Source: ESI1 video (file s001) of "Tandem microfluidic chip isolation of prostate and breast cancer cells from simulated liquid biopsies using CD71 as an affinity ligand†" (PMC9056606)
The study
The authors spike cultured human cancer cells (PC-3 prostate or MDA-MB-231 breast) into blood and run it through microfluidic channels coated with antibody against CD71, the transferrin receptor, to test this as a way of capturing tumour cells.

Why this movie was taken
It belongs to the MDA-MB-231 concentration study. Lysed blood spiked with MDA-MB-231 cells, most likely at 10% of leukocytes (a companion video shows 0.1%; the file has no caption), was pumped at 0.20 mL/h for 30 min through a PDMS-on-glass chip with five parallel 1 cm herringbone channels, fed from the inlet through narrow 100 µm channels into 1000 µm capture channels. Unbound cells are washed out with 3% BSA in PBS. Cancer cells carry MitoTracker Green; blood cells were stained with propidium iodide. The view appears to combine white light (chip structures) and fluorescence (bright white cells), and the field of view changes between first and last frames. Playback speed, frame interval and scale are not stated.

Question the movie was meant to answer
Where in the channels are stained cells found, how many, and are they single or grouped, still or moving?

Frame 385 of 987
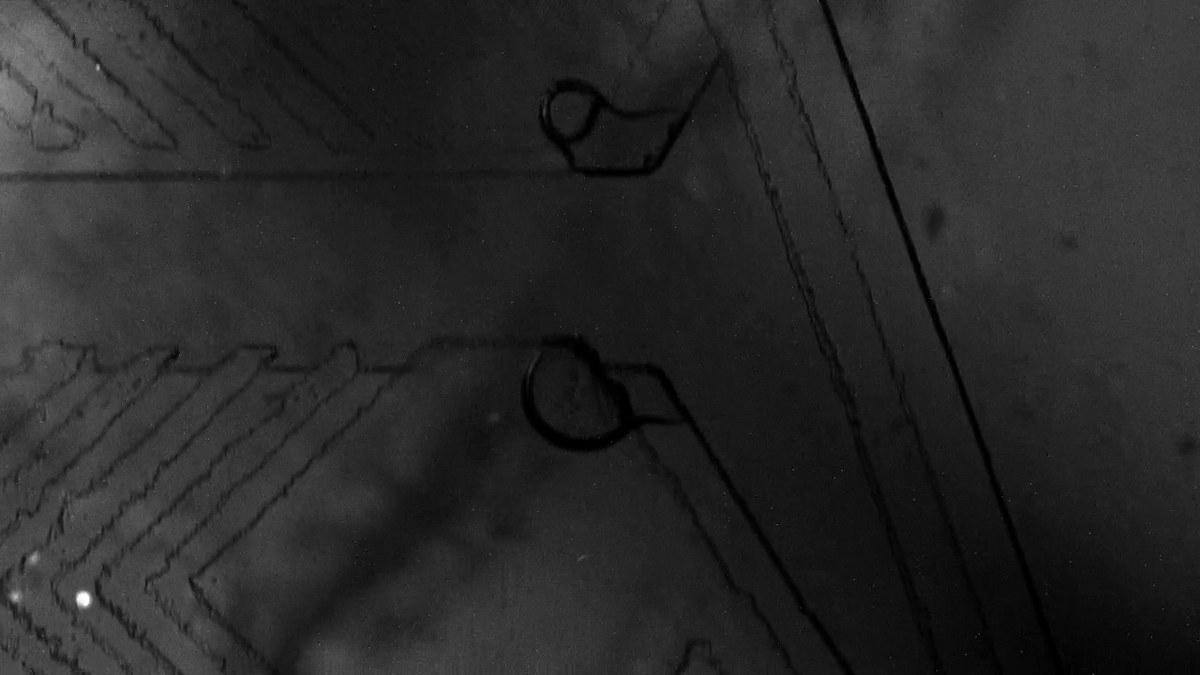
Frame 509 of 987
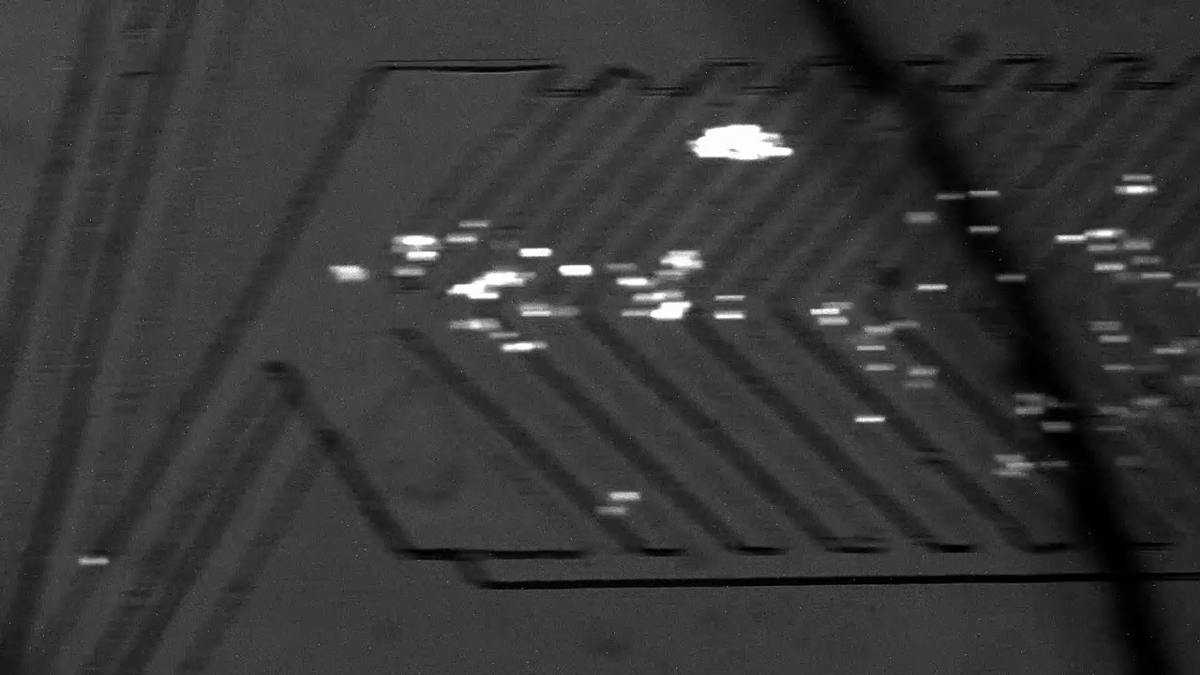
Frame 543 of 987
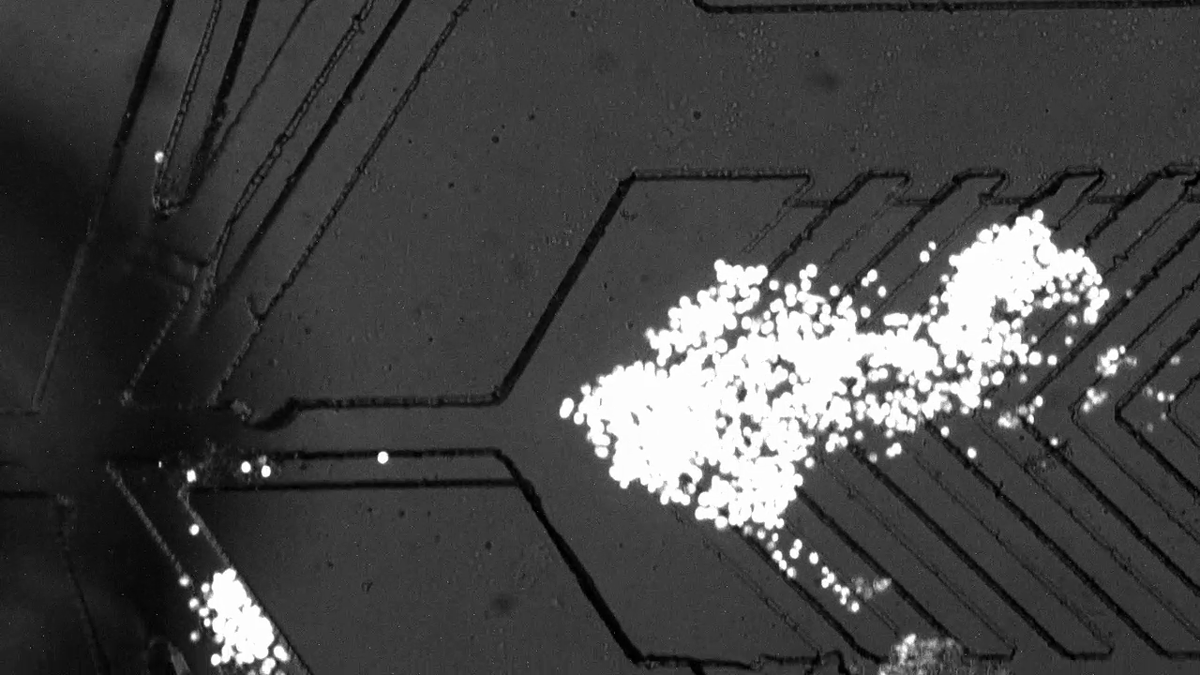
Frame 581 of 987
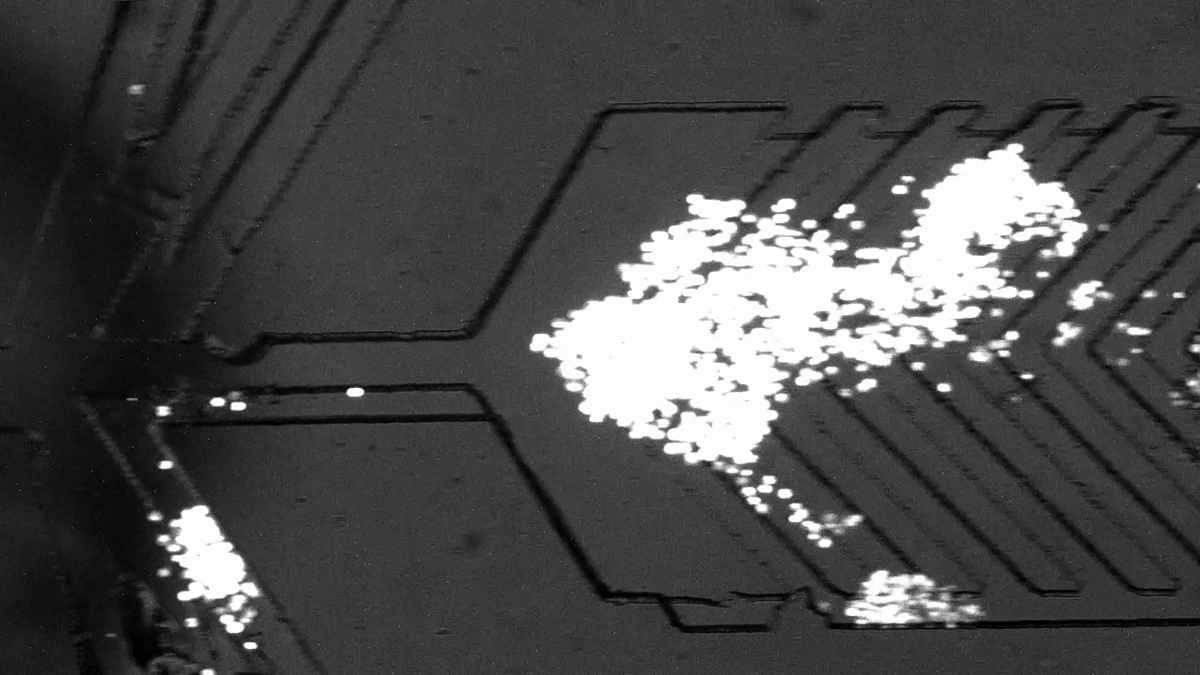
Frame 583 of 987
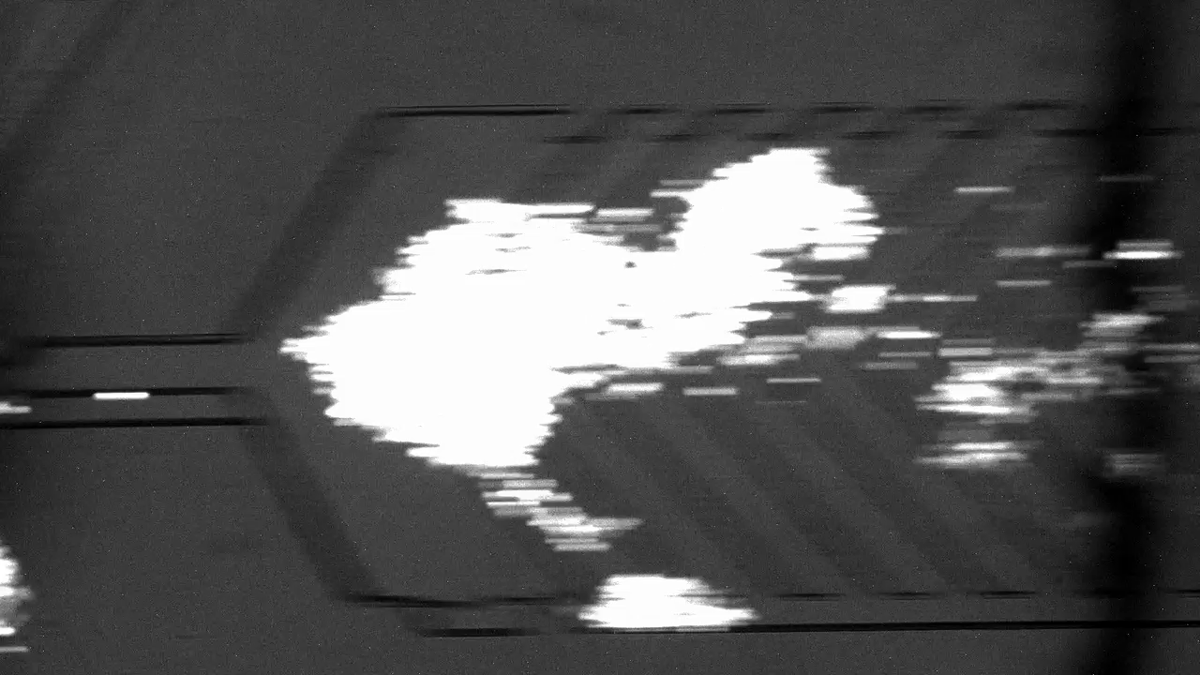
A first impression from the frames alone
Cells focus onto the line of groove apices, and broad upstream crowds narrow into a midline band. The frames show chevrons pointing upstream, with apices that stay on nearly one line along each channel and no clear side-to-side stagger. Retained cells form a broad crowd upstream (597, 844) and a narrow band on the apex line farther down (633-647, 788). The flanks there are nearly bare although they should carry the same coating. It is established that groove patterns of this type drive paired, opposite circulations. If the grooves lie in the PDMS ceiling, flow near the ceiling should run outward along the arms and flow near the glass should return inward, sweeping settling cells to the midline. I infer that the pattern records hydrodynamic focusing of settling cells, with CD71 antibody perhaps only fixing them afterwards. This would make the chip a focuser more than an even mixer and leave much of the coated area unused. It also offers a way to explain a companion movie in which cells line the sides, if chevron direction, flow direction or groove face differed.

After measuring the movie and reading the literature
Chevron grooves herd captured cells to the midline
Cancer cells held in this grooved chip form a broad crowd near the inlet that thinned to a narrow stripe along the groove tips in three of five channels; the likely cause is steering of moving cells by the grooves, which the authors already report as centring in forward flow and wall-hugging in reversed flow.

The decisive tests for retained cells could not be run: no movie follows the same cells from flowing to stuck, gives depth, shows loading of the 10% sample, or shows an uncoated chip. What follows is therefore firm on the pattern and inferential on its cause.

The first reader saw captured cancer cells strung along chevron tips, with broad upstream crowds thinning to a midline band. The band is real: beyond 4 mm, 76% of about 1,300 spots in five channels lie within 100 um of the apex line, where an even spread would give about 20%. Narrowing is clear in 3 of 5 channels: 68% half-width falls from 181 to 50 um, 185 to 86 um and 196 to 66 um. Channel 1 leans the same way with 11 cells in its last bin; channel 5 shows no trend, with a poor stitch. Distance predicts narrowing with cell number included, but in the two densest channels width also follows cell number closely.

A reversal test already exists for moving white cells (captions). In forward flow 538 of 1,332 track positions lie within 100 um of the apex line; in reversed flow 43 of 763 do, and 527 of 763 lie 200-520 um away. Median drift is inward forward and outward reversed, but mean drifts are small and often not distinct from zero. After the first forward field, focusing does not improve steadily. The dilute ESI2 run also has most retained cells near the apex line.

So groove-driven focusing of moving cells is well supported, and it probably places the retained cells. Two things count against a simple account. Moving cells dip near the apex line in 6 of 8 fields, whereas retained cells peak there in 4 of 5 channels and are flat-topped in the other. And the inlet crowd has another likely contributor, which the authors name: clusters and non-specific binding. Settling onto glass under ceiling grooves is plausible but unseen. Antibody matters for retention: the uncoated chip held about one PC-3 cell.

The core is not new. Section 3.4 states that forward flow centres moving cells and reversed flow sends them to the walls, and credits the herringbones. Groove focusing of settling particles, including two peaks over herringbones, is published. What I did not find is the retained-cell profile and its mismatch with moving lanes: a small practical point about unused capture area in one chip.

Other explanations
1. Inlet jet and overload create the upstream crowd, so narrowing is partly an inlet deposit ending. FOR: piles at the inlets of channels 3 and 4; SD follows cell number in these two channels; the paper blames clusters and non-specific binding. AGAINST: widths still fall from 2-4 mm to >6 mm in channels 2-4; channel 2 narrows without a link to number. About 60% as a contributor to narrowing, 10% as the sole cause.
2. Width follows only local cell number. FOR: correlations of 0.71 and 0.79 in channels 3 and 4. AGAINST: distance effect survives in the joint fit. About 10%.
3. Selective washing strips the flanks. FOR: ESI1 was filmed during wash, so deposition is unseen. AGAINST: moving cells already favour the middle. About 15% as a contributor.
4. Groove-tip trapping or uneven antibody. FOR: could turn two moving lanes into one retained peak. AGAINST: reversal moves flowing cells to the walls; this does not test where cells stick. About 20% as a contributor, 5% as the main cause.
5. Imaging artefact. AGAINST: sharp stills, five channels, flanks in focus. About 1%.

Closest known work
Nearest: PMC9056606 (source, opened): same chip, states centre focusing of moving cells and wall focusing on reversal. Left over: width of the retained band along the channel and its mismatch with moving lanes.
Nearest outside the source: PMC8392838 (passages opened): grooves drive side-to-centre flow near the groove face; sedimenting 15 um particles focus, with strong two-peak distributions for closed herringbones, like the ESI3 lanes. Differs: grooves in the glass floor, no antibody capture.
PMC7813873 (passages opened): V-groove focusing of particles and cells, sharper at slower flow, attributed to settling; cites Hsu et al. 2008 (herringbone focusing of 9.9 um beads), which I did not open.
PMC5096722 (passages opened): forward versus reverse herringbone flow, for dye mixing.
PMC6843196 (passages opened): wavy-herringbone capture; low-shear trapping, no captured-cell profile in the passages seen.
PMC5253733 (abstract opening only): arc grooves on the top surface focus particles, with inertia.

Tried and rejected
Dark-wall tracing gave wrong slopes in channels 1 and 3; replaced by groove symmetry. First tracking paired mostly static specks; replaced by three-frame links. First ESI2 threshold found 2 spots and missed plainly visible cells, so it was discarded and rerun: 144 detections with repeats and debris, median |offset| 31 um, 71% within 100 um. Cell number as the whole reason for narrowing is disfavoured by the joint fit, not excluded in dense channels 3 and 4. Channel 5 gives no narrowing; its distances are unreliable, though its bins are in the pooled fit.

